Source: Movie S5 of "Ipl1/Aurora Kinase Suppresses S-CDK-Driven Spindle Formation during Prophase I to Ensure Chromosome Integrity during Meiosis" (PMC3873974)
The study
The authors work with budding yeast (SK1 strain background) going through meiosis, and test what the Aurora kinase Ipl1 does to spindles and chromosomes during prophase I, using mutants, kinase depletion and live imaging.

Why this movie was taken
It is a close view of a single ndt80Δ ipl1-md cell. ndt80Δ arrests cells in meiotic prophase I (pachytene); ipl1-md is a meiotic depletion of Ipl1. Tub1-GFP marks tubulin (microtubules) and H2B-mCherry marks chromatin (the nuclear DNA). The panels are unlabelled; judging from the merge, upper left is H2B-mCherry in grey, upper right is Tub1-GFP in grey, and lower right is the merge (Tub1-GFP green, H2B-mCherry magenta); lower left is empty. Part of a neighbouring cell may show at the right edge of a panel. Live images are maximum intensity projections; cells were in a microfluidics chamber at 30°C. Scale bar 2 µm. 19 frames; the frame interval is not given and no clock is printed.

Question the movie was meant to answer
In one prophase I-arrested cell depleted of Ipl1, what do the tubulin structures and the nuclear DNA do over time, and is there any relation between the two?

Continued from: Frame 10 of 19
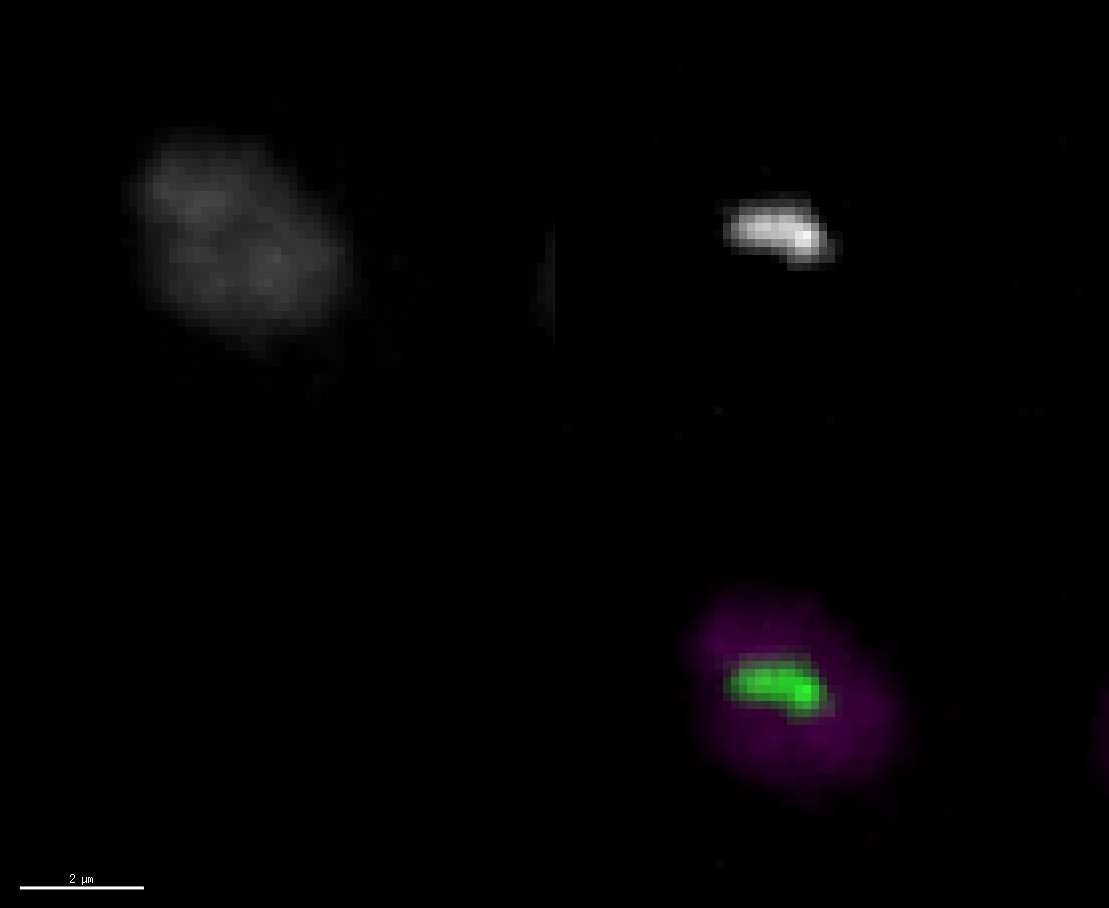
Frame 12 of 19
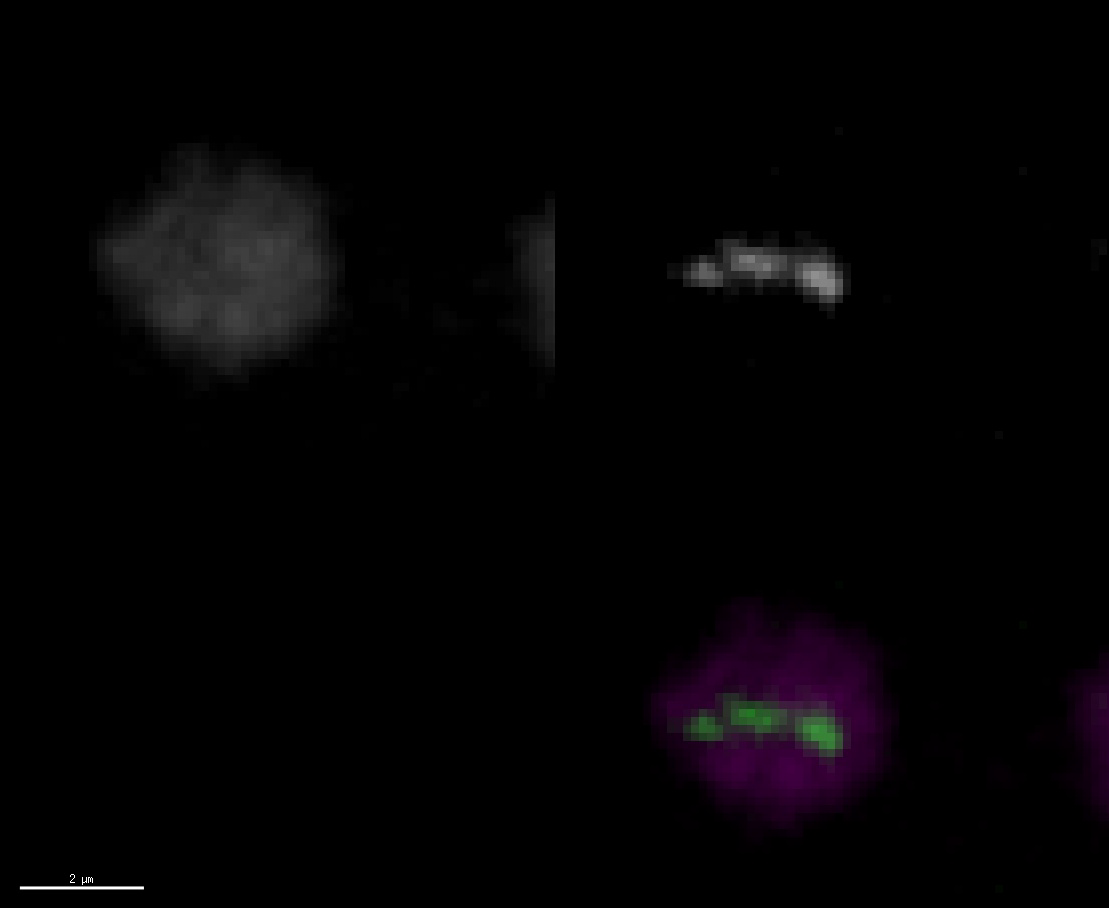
The microtubule array stays collapsed for one more frame, then partly re-extends as a weaker, patchier structure. Tub1-GFP first bends into two bright, joined foci still about 2 µm long, probably two pole-based arrays with little space between them. It then spreads to about 2.7 µm as three dim patches with faint joins. It dims more than stretching the same polymer would predict, so the array has probably also lost microtubules, though changed tilt could contribute.

The chromatin now breaks the simple pairing of short array with compact chromatin: while the array is still short, H2B-mCherry throws out a blunt lobe beside a notch, well beyond the microtubules, and as the array lengthens the mass rounds to about 4 µm across. Visible-bundle length therefore cannot alone set nuclear shape; actin-driven movement or microtubules too faint to detect could make that lobe. Local coupling remains possible, because one bundle end lies near the notch and later the faint end points into a chromatin corner. The chromosomes remain in one mass.

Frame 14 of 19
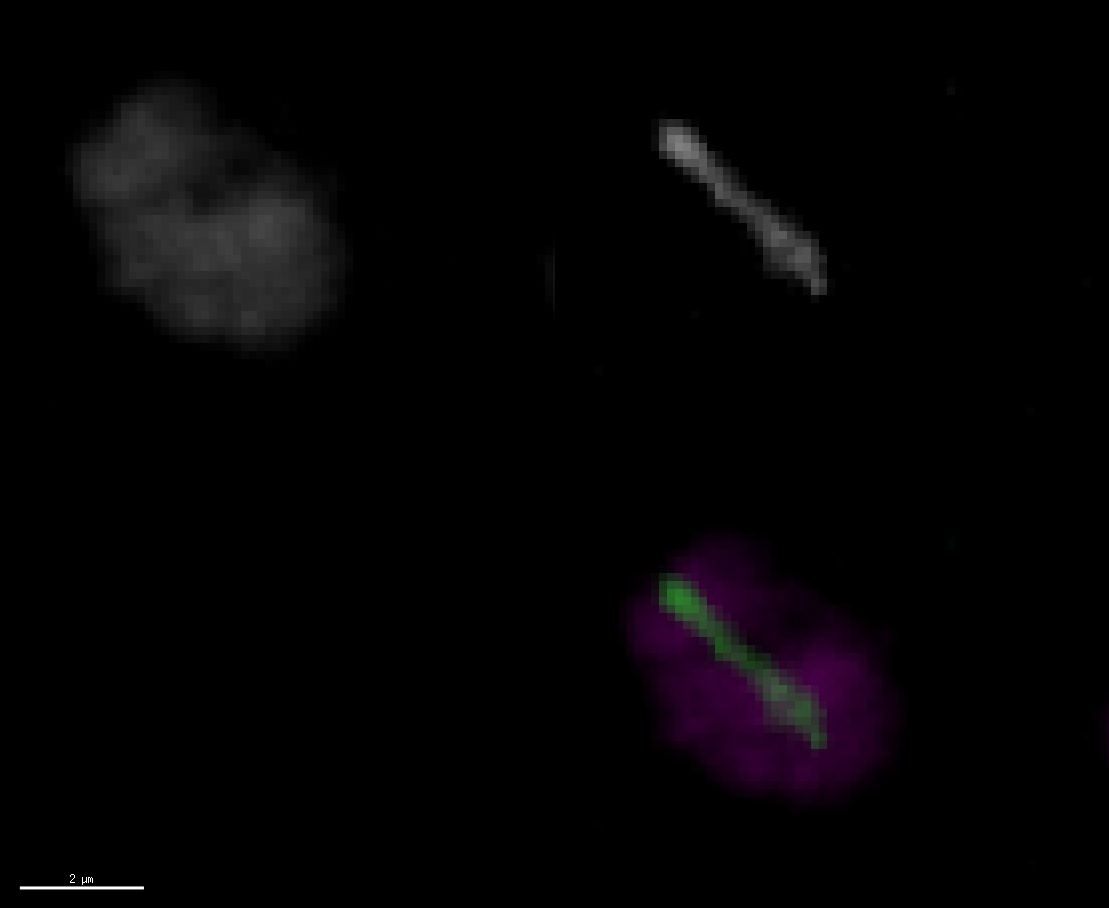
The microtubule array rebuilds and extends for a third time, now over two frame steps: Tub1-GFP lengthens from about 2.7 to 3.2 and then 3.9 µm. Beaded patches remain in the first step; by the second they have joined into one continuous, nearly straight bar with a bright end, a thin middle and a broader, dimmer end tapering to a point. Probably new polymer restored the bridges between two pole-based arrays while sliding or growth separated them. The unequal ends suggest that the two sides carry different microtubule numbers, although tilt could contribute.

The chromatin elongates in parallel, from about 4 to 4.5 and then 5 µm, and its long axis tracks the bundle through a swing and partial return. A notch deepens into an H2B-poor cleft beside the bundle's middle, with one bundle end in each connected lobe. This restores the association that the chromatin lobe at frame 11 had broken and favours microtubules stretching the nucleus, though an exposed nucleolus could still explain the cleft. Nothing has segregated.

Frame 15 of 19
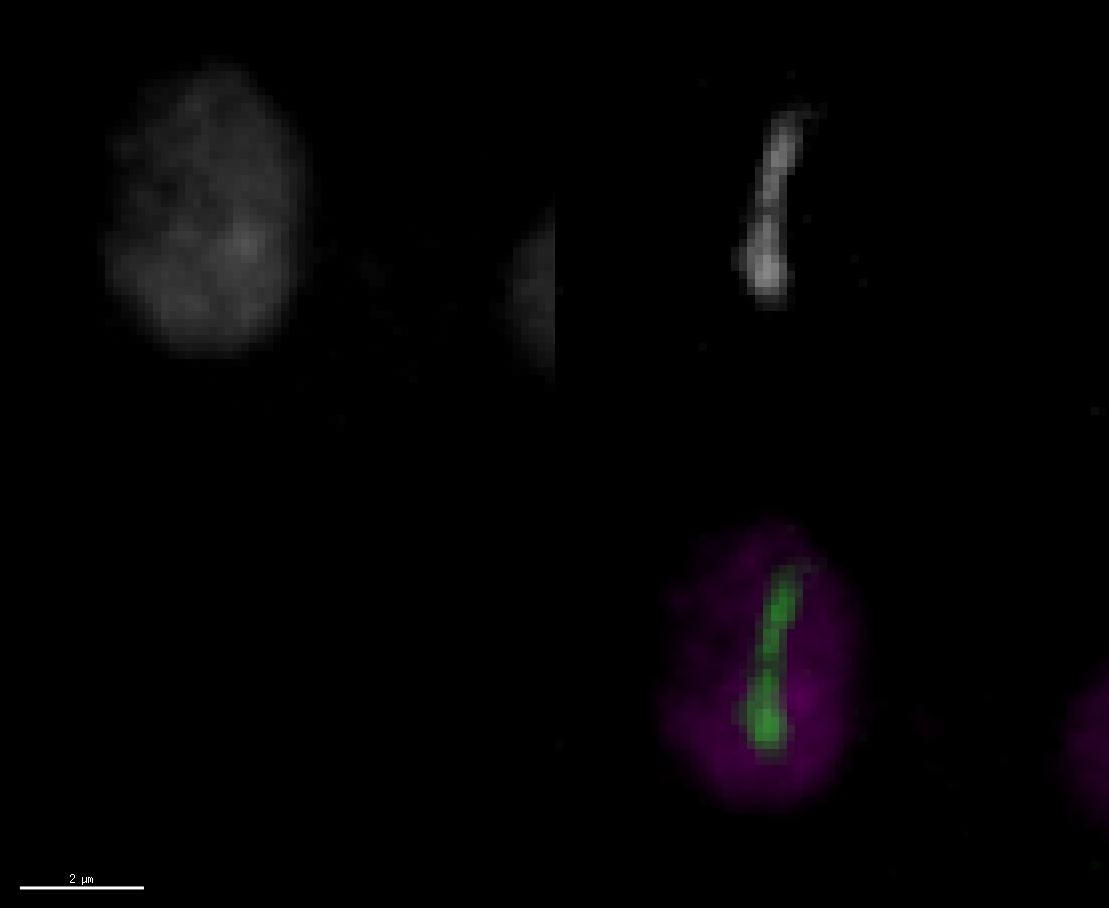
The microtubule array shortens modestly and begins to thin in its middle, while the whole nucleus appears to turn with it. Tub1-GFP falls from about 3.9 to 3.2 µm, much less than in the abrupt collapses. A faint gap now separates a broad, bright end from a dimmer half ending in a weak hook. Probably the bridge between two pole-based arrays is losing microtubules, with a few splaying at the hooked tip; some tilt could also shorten the bar.

The chromatin loses its cleft and becomes a smoother ovoid, but stays long, about 4.8 by 3.3 µm, and aligned with the bundle. A diffuse H2B-poor area now lies on one flank. A turn of roughly 130° would carry the bright end, the tapered end and the old cleft near their new places, whereas a turn of about 50° would require tubulin to switch ends. The nucleus may therefore carry the array around as a unit, so shared alignment need not mean that microtubules drive the movement. Nothing has segregated.

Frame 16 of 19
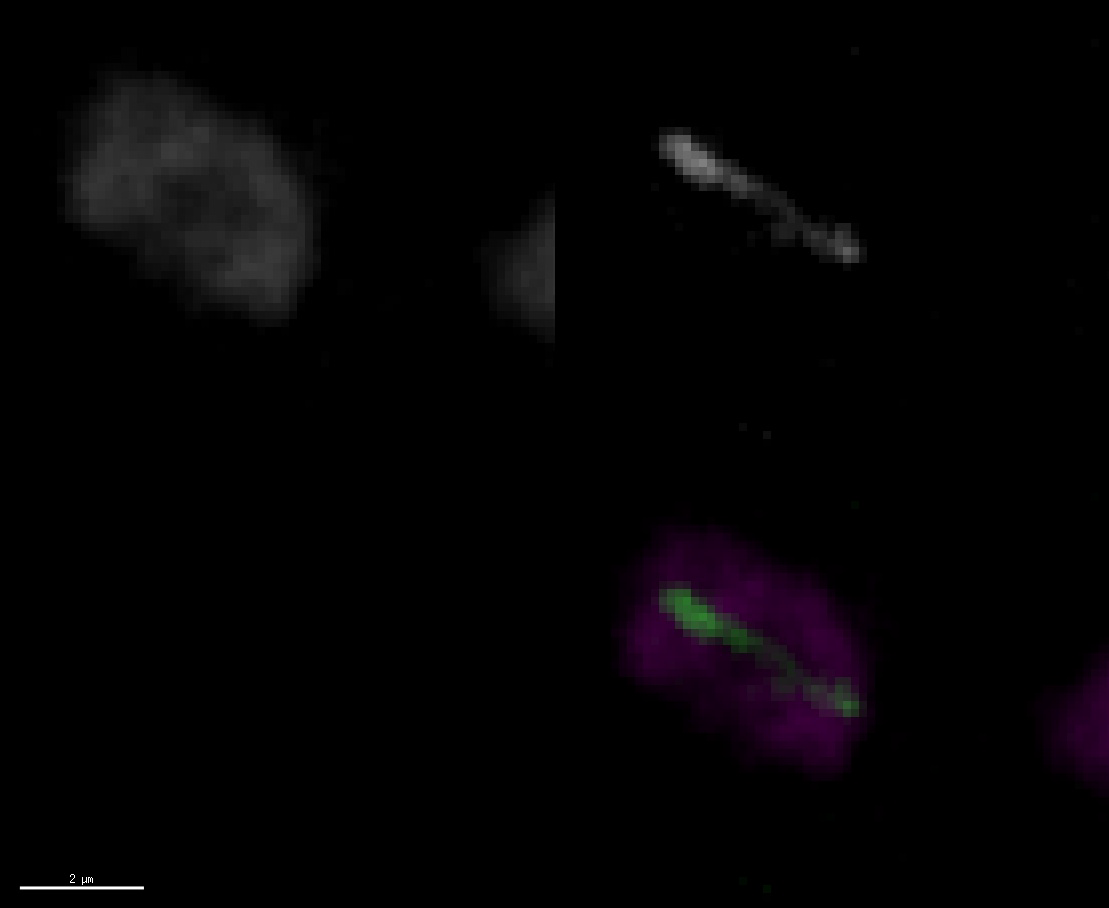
The microtubule array re-extends after its partial shortening, so the thinning at frame 15 did not lead to another full collapse. Tub1-GFP lengthens from about 3.2 to 3.8 µm and the gap fills with a dim, slightly bent strand. Sliding or growth probably drew the bridge out while a few overlapping microtubules held. One broad end keeps most of the tubulin. A faint spur beside the weaker half, and its small terminal focus, suggest splayed microtubules and an array still unevenly built.

The chromatin changes shape with little net lengthening, from a smooth ovoid to a blunter, bean-like mass still about 4.9 µm long, so bundle length and nuclear stretch match only loosely here. An H2B-poor area now lies under the thin middle, which fits local displacement by microtubules or a nucleolus turned into view. Both axes swing, the bundle by about 110° if its bright end is the same one, or 70° if tubulin switched ends; shared rotation therefore remains possible. The chromosomes stay unsegregated.

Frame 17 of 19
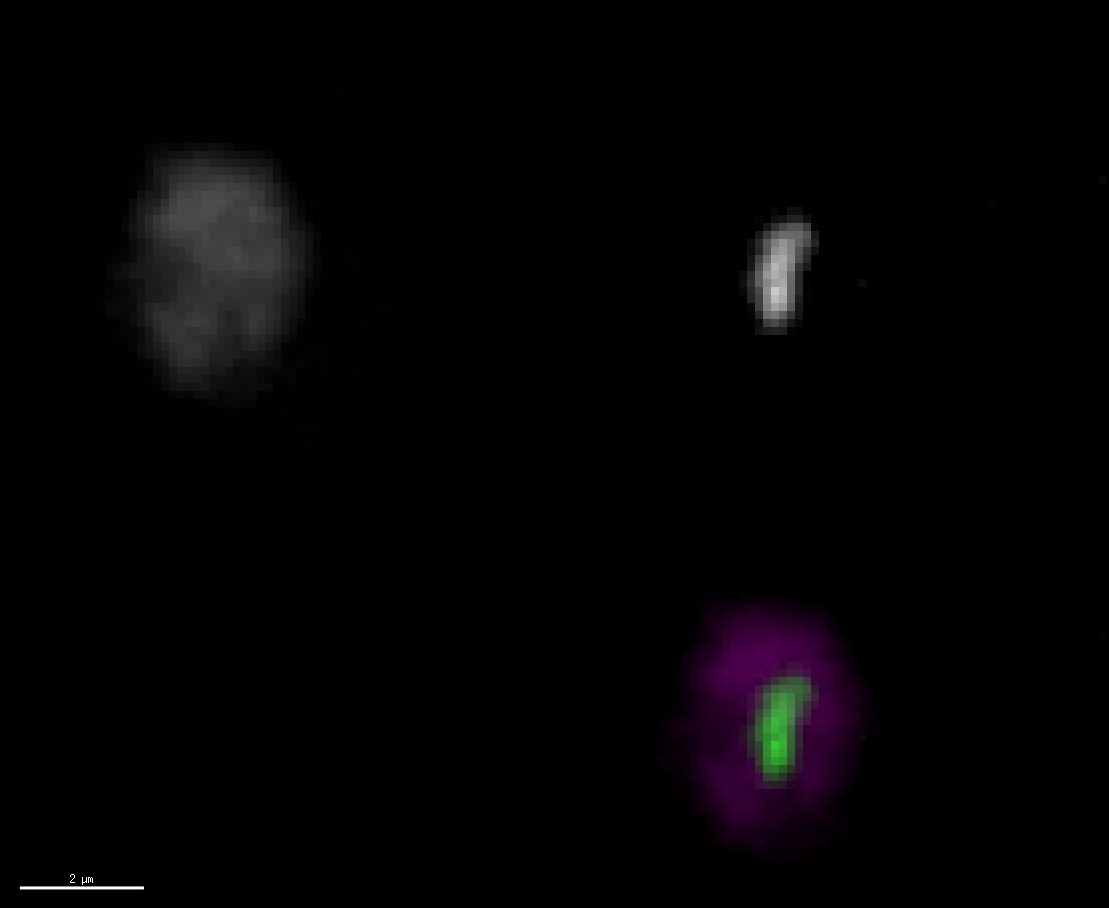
The microtubule array collapses a fourth time, halving its Tub1-GFP length from about 3.8 to 1.9 µm in one frame step. The long, dim strand becomes a thick, bright, bent rod with most tubulin toward one end, much like the collapse at frame 10. The re-extension at frame 16 therefore only postponed failure. A thin middle again came just before, so weak bridging between two pole-based arrays probably gave way and their microtubules bunched together. Tilting could shorten the rod and brighten it locally, but the bend and a roughly 1.6-fold rise in summed tubulin signal argue against tilting alone.

The chromatin compacts with it, from about 4.9 to 4.1 µm, and stays in one mass, restoring the pairing of short array with compact nucleus. Its narrow dimension stays about 3 µm, so a nucleus tipping toward the viewing axis could look the same as one that recoils. It is not smooth: a small H2B-poor notch sits at the rod's bright end, and another weak area lies on one flank, away from the rod. Microtubules could have made the first but not readily the second, so a rotated nucleolus or actin-driven movement probably contributes.

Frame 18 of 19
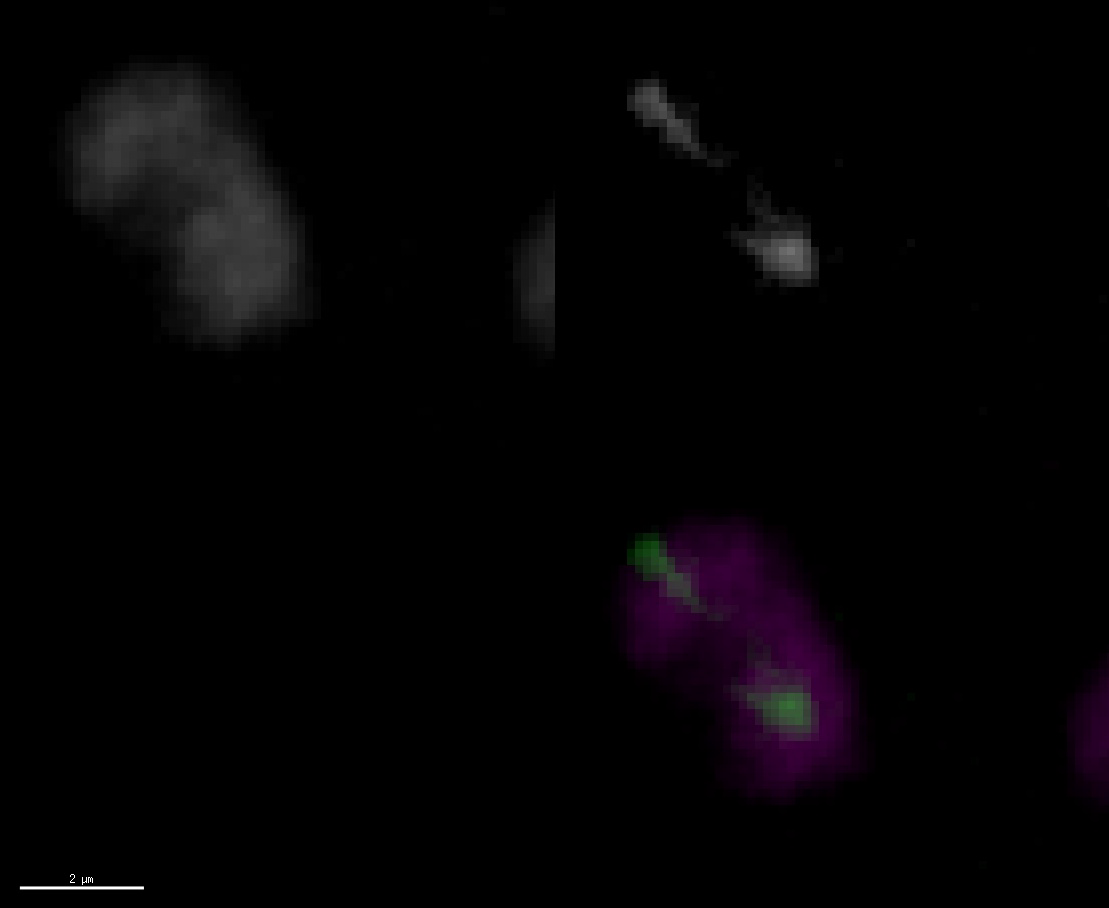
The microtubule array re-extends to its greatest length so far and shows its clearest two-part structure. Tub1-GFP goes from about 1.9 to 4.4 µm in one frame step, and the thick rod becomes two separate arrays: a focus with a tapering tail, and a larger, brighter focus with two short, splayed spurs. Their tails point toward each other across a nearly empty gap, as expected of microtubules growing from two separated pole bodies, so this is the best evidence yet for an unstable bipolar spindle. Sliding probably drove them apart, with any remaining bridge too faint to detect; pulling from outside the nucleus is an alternative.

The chromatin stretches from about 4.1 to 5 µm and bends into a bean, with one focus at the very edge of one lobe, as a pole at the envelope would be, and the other within the second lobe. This supports poles deforming the nucleus. The H2B-poor hollow beside the gap could still be nucleolus, and the lobes remain connected, so nothing has segregated.

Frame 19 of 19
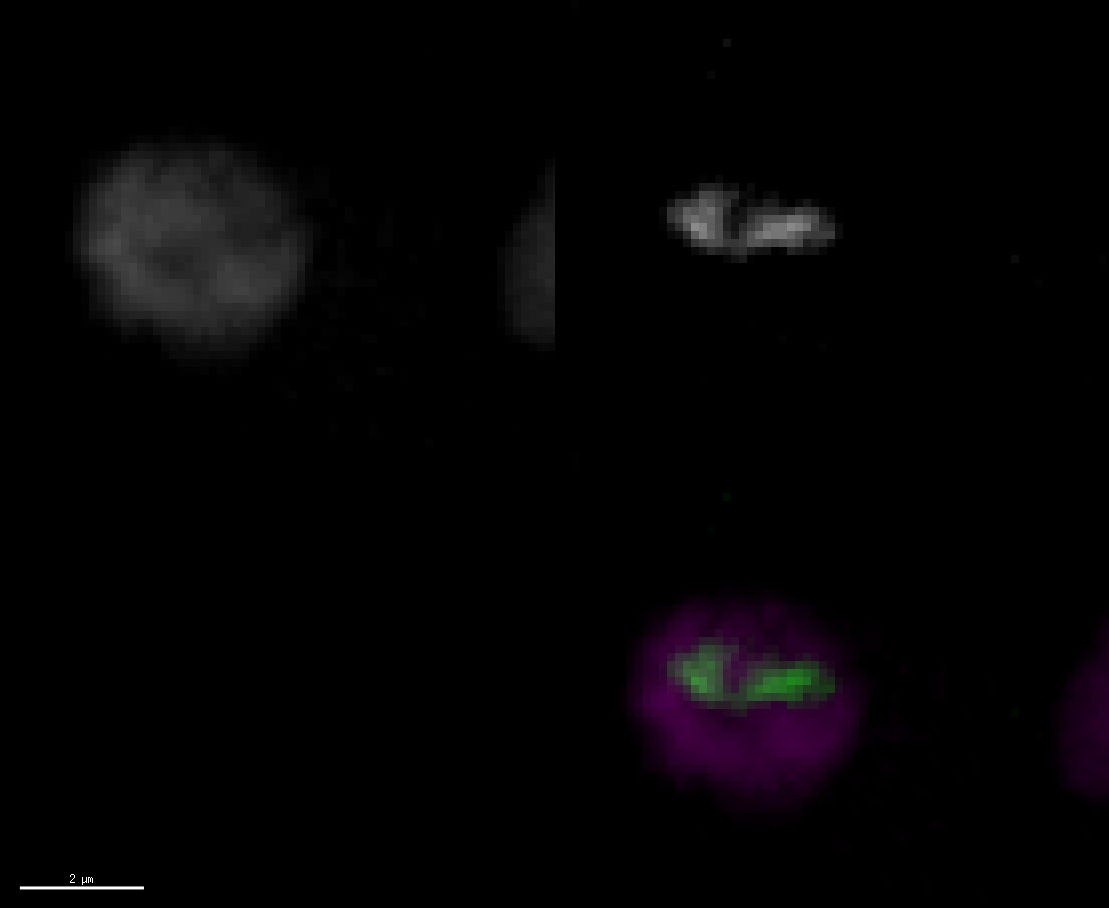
The microtubule array collapses a fifth time. Tub1-GFP falls from about 4.4 to 2.7 µm in one frame step, and its two halves are rejoined by a faint, bent strand, one half a bright rod, the other a broader patch set at an angle. Two separated arrays probably lost the force holding them apart and drew together without lining up. The kink argues against simple tilting of a straight spindle.

The chromatin recoils from a bean 5 µm long to a nearly round mass about 3.9 by 3.4 µm. Its narrow dimension widens as the long one shrinks, which fits relaxation of a stretched nucleus better than tipping alone.

Across the movie, this prophase-arrested cell repeatedly extends and loses a spindle-like array without segregating its chromosomes. Long arrays usually accompany stretched chromatin, supporting microtubule-driven deformation, but the lobe at frame 11 shows another influence, and the order of cause remains unresolved. One depleted cell cannot by itself assign this to Ipl1 loss. In the study's companion ndt80Δ movie with Ipl1 present, Tub1-GFP stays almost entirely in compact foci about 1.5 µm across at the nuclear edge, which supports long arrays being a consequence of the depletion.

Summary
Without Ndt80, this cell should stay in prophase I with adjacent spindle pole bodies and only a small microtubule array inside its closed nucleus. Instead, it holds a long, spindle-like Tub1-GFP bundle from frame 1 (about 3.4 µm). The array never settles. It reaches about 4 µm at frames 4, 6, 9 and 14 and 4.4 µm at frame 18, and shortens abruptly at frames 5, 7, 10, 17 and 19, to as little as 1.8 µm. Probably two pole-based arrays slide apart on a few overlapping microtubules, lose that bridge, draw together and rebuild it. At frame 8 the bundle straightens before it lengthens. H2B-mCherry usually stretches, folds or lobes when the array is long and rounds up when it is short, as expected if microtubules strain the nucleus. The chromatin remains one mass throughout. Times are frame numbers because no interval is given, and the poles are unlabelled.

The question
Partly answered. The movie clearly shows tubulin structures that repeatedly extend, break up and shorten, and unsegregated DNA that repeatedly changes shape. The two are related: array length and chromatin length rise and fall together over the 19 frames (rank correlation about 0.85), and their axes lie within about 25° in every frame but 11. At frame 11 a chromatin lobe forms off a short array, and frame 16 fits only loosely. Shared rotation and tipping explain some of the match: at frames 5, 10 and 17 the nucleus shortens without widening, whereas at frame 19 it widens as a recoiling nucleus should. The movie does not show which changes first. It has no control of its own, but the companion ndt80Δ movie with Ipl1 shows compact tubulin foci, with only about 2% of measured arrays over 2.5 µm, against about 21% in the companion depleted population, where nuclei with long arrays are also longer. Other work proposes that Ipl1 holds the duplicated pole bodies together in prophase and also shows that it promotes loss of the kinetochore protein Ndc80 (PMC8254699). Its depletion might therefore both permit a spindle and leave chromosomes something to be pulled by; neither is visible here.

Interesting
1. The array's middle is faint before four of the five abrupt collapses (frames 4, 9, 16 and 18), but the bundle at frame 6 was continuous before it collapsed, and thin middles at frames 3 and 15 led to none. Weak midzone crosslinking could favour collapse without being the only trigger. Low to moderate confidence. Image an Ase1 or Cin8 marker with labelled poles at short intervals, and test whether midzone loss precedes pole approach.

2. The two halves often carry unequal tubulin (frames 7, 14, 16 and 18). Old and new pole bodies could differ in microtubule nucleation, or polymer could shift between them. Low confidence, since tilt also alters brightness and the ends cannot be tracked reliably. Mark the older pole with a slow-maturing Spc42 fluorophore and measure tubulin at each pole.

3. H2B-poor hollows lie beside the bundle (frames 9, 14, 16 and 18), but some lie away from it (frame 17). Nuclei in the Ipl1-positive ndt80Δ movie are also elongated and irregular although they have only small tubulin foci, so a spindle is not needed for such shapes; actin-driven telomere movement, which deforms yeast prophase nuclei (PMC8656277), is the likely background. The hollows could be displaced chromatin or the nucleolus. Low confidence. Label the nucleolus with Nop1, then compare microtubule depolymerisation with actin disruption or csm4Δ.

